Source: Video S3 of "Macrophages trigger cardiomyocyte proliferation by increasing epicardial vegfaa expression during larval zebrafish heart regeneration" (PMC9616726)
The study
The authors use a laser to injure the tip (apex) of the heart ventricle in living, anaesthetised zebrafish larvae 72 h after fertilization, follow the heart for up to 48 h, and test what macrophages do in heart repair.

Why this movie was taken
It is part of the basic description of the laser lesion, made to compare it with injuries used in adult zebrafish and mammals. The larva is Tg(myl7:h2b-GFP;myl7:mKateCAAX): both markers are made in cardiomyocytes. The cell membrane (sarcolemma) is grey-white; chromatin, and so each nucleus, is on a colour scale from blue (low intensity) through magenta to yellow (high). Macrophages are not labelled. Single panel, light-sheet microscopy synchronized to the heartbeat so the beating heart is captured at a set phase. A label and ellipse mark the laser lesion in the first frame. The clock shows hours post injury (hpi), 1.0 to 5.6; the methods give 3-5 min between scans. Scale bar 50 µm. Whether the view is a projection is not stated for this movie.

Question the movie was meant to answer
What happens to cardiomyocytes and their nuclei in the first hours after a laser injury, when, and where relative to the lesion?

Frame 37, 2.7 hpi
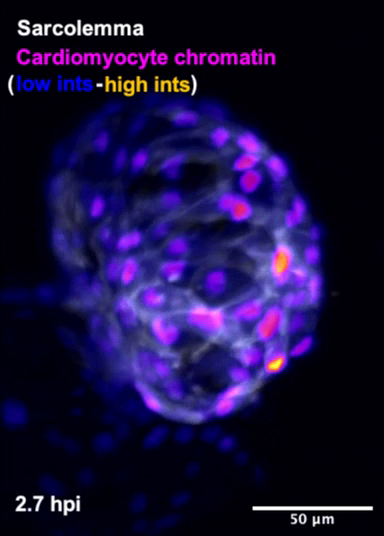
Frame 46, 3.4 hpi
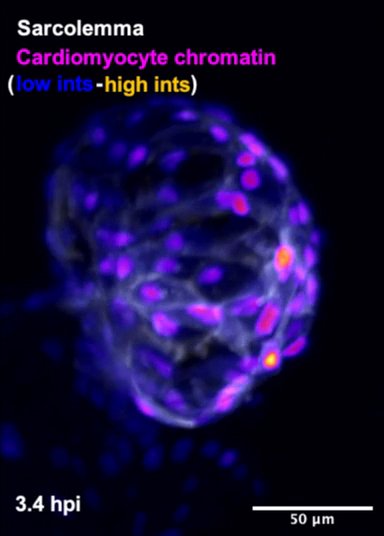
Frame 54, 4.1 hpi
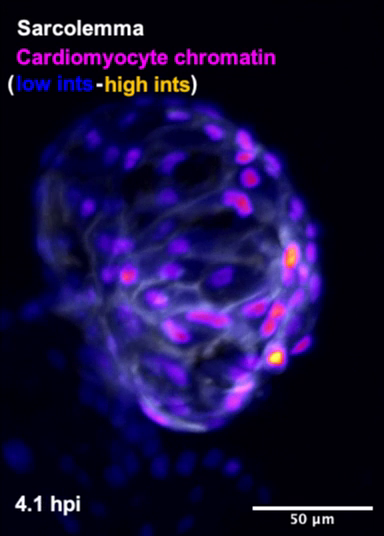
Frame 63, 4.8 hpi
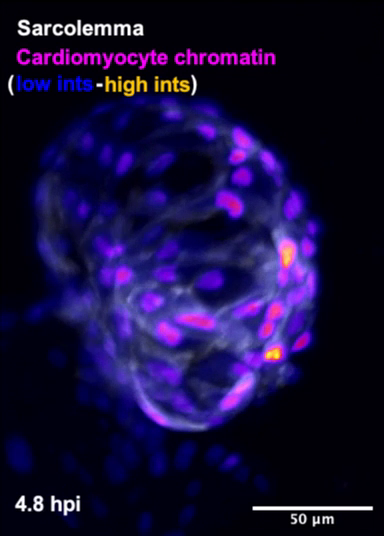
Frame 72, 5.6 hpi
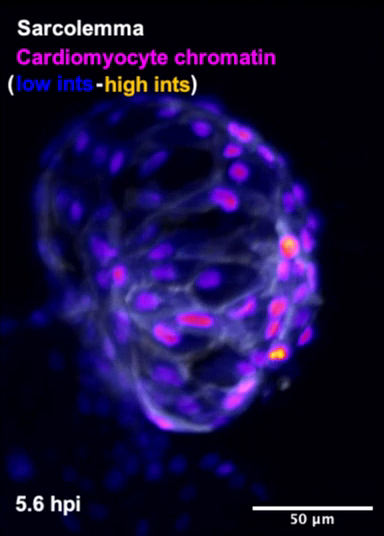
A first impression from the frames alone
Dying cardiomyocyte sheds membrane outward before its nucleus leaves the wall. Seen: just after 4.3 hpi the membrane halo shrinks, the nucleus flattens, and a membrane bud appears outside the wall; it later becomes a detached ring-like body without bright chromatin, while the condensed nucleus stays put. Inference: the cell is dismantled in pieces, cytoplasm and membrane first and toward the pericardial side, instead of being extruded whole. A fainter round outline around the piece could be a phagocyte, but none is labelled.

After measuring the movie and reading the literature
Dying heart cell loses membrane before its nucleus
In one larval zebrafish heart, one dying muscle cell beside a laser wound loses about half of its visible membrane signal as a small membrane ball appears outside the wall, while its shrunken nucleus stays and leaves only hours later; whether a scavenger cell takes the ball is untested, and the authors tag the spot "Debris removal" in another movie.

First, the limits. This is 1 cell in 1 heart; the other cell arrowed as apoptosing does not do it, and no other movie can test it. No phagocyte is labelled, and a test of whether the suspected phagocyte moves with the piece came out negative.

After laser injury, cardiomyocytes at the lesion edge die by apoptosis. The first reader noticed that one of them seems to lose membrane to the outside while its condensed nucleus stays.

That observation holds. At frame 58, just after 4.3 hpi, a membrane dot appears at the cell's lower neck, grows, and by frames 64-72 is a separate round or ring-like body outside the wall. The rim of the cell fades from 69.5 to 33 while the second arrowed cell stays at 84-105. The nucleus flattens slightly and stays. Two corrections: rim loss begins with or after the bud, not before it, and the rim had first brightened by a similar amount.

Video S7 is the same heart, in separate colours and running to 11.4 hpi. There the detached piece is sarcolemma with little chromatin. The nucleus-bearing remnant stays past 6 hpi, moves outward by about 8 hpi, then breaks into grains in or over a large dim sphere. So for this cell the order is membrane first, nucleus hours later.

The mechanism is untested. As the piece detaches, a round dim body lies beside it, with the colour of the faint nuclei of unlabelled cells below the heart. I infer that an unlabelled phagocyte takes part, at about even odds. Against it, body and piece do not move together. Blebbing by the cell alone, or membrane from the neighbouring wall cell at whose junction the first dot lies, remain open. 'Sheds' therefore says more than is shown.

The authors marked the event: in Video S7 an arrow reads 'Debris removal' at this spot, then 'Apoptosis' on the remaining nucleus. The passages read report macrophage uptake of debris and macrophage-independent expulsion of dead cells but not this order. Figs 2, 3 and S2 do not show it.

Piecemeal removal of dying cells is known: the C. elegans linker cell splits into two separately engulfed fragments, and zebrafish microglia ingest fragments of laser-killed neurons. What is left as new is the timing in one cardiomyocyte, after a short search. A macrophage reporter with the membrane label, in several hearts, would settle who removes the piece and how often.

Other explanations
1. Apoptotic blebbing by the cell alone, the fragment loose in the pericardial space (about 30%). For: starts as a dot on the cell neck; jumps of 1-12 um fit a loose body beside a beating heart; no co-movement with the companion. Against: the piece stays near the cell for over an hour; companion and cloud appear at the same time.

2. The piece comes from the neighbouring wall cell or the strand between the cells (about 15%). For: the first dot is at that junction and the strand is gone at frame 58. Against: the halo of the dying cell then falls by about half; both may contribute. A phagocyte could act here too.

3. Debris from elsewhere (about 4%). For: a faint membrane speck with a blue companion was already on the wall nearby from about frame 33-38. Against: it remains in place beside the new piece.

4. Artefact of focus, projection, bleaching or scaling (about 1%). Against: flat second cell, event in both renderings. Overlap in projection cannot be fully excluded, because no z data are given.

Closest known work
PMC9616726 (opened; source), nearest: same event labelled 'Debris removal' in Video S7, and macrophages internalising GFP+ myocardial debris in other larvae. Left as new: only the order in this one cell, membrane piece about 4 h before the nucleus-bearing remnant leaves.
PMC12632748 (opened): C. elegans linker cell splits; the two fragments are engulfed by different cells, and the small fragment lacks the nuclear proteins examined. Same separation; differs in organism, non-apoptotic death and identified engulfers.
PMC4553390 (opened): laser-killed zebrafish spinal neurons bleb and microglia ingest fragments. Differs in cell type; order relative to the nucleus not in the passages read.
PMC7604347 (opened): same injury model, apoptotic border zone; no fragment shedding in the passages found.
PMC8601713 (opened): related larval heart injury work; no cardiomyocyte fragments in the passages found.
PMC6329608, PMC8216718, PMC11234374 (abstracts only): whole-cardiomyocyte extrusion to the outer side in mutants; differs, whole cells leave.
PMC12401683 (abstract only): apoptotic cells disassemble into apoptotic bodies or lyse; the general class.

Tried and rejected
Against my reading: co-movement of companion and piece, claimed by eye in my first version, is withdrawn; correlations are near zero over 7 steps. The seeds were placed by hand and 5 of 9 refinements hit the search edge, so this is weak evidence either way. The colour comparison with distant nuclei worked in the main movie but failed in S7, where the search picked up the scale bar or text. An earlier automatic tracker of the companion locked on the cell edge and is not used. The halo fall follows a rise of similar size. The second arrowed cell loses no halo.

Rejected: bleaching, focus or scaling; repeated frames; whole-cell extrusion at 4.4 hpi (nucleus stays).

Not possible: mass balance of halo and piece after colour mapping; 3D containment; independent repeat; phagocyte identity. In S7 the author's arrow covers part of the cell in frames 45-58 (masked) and frames 72, 76 and from 96 on measured other nuclei (discarded).

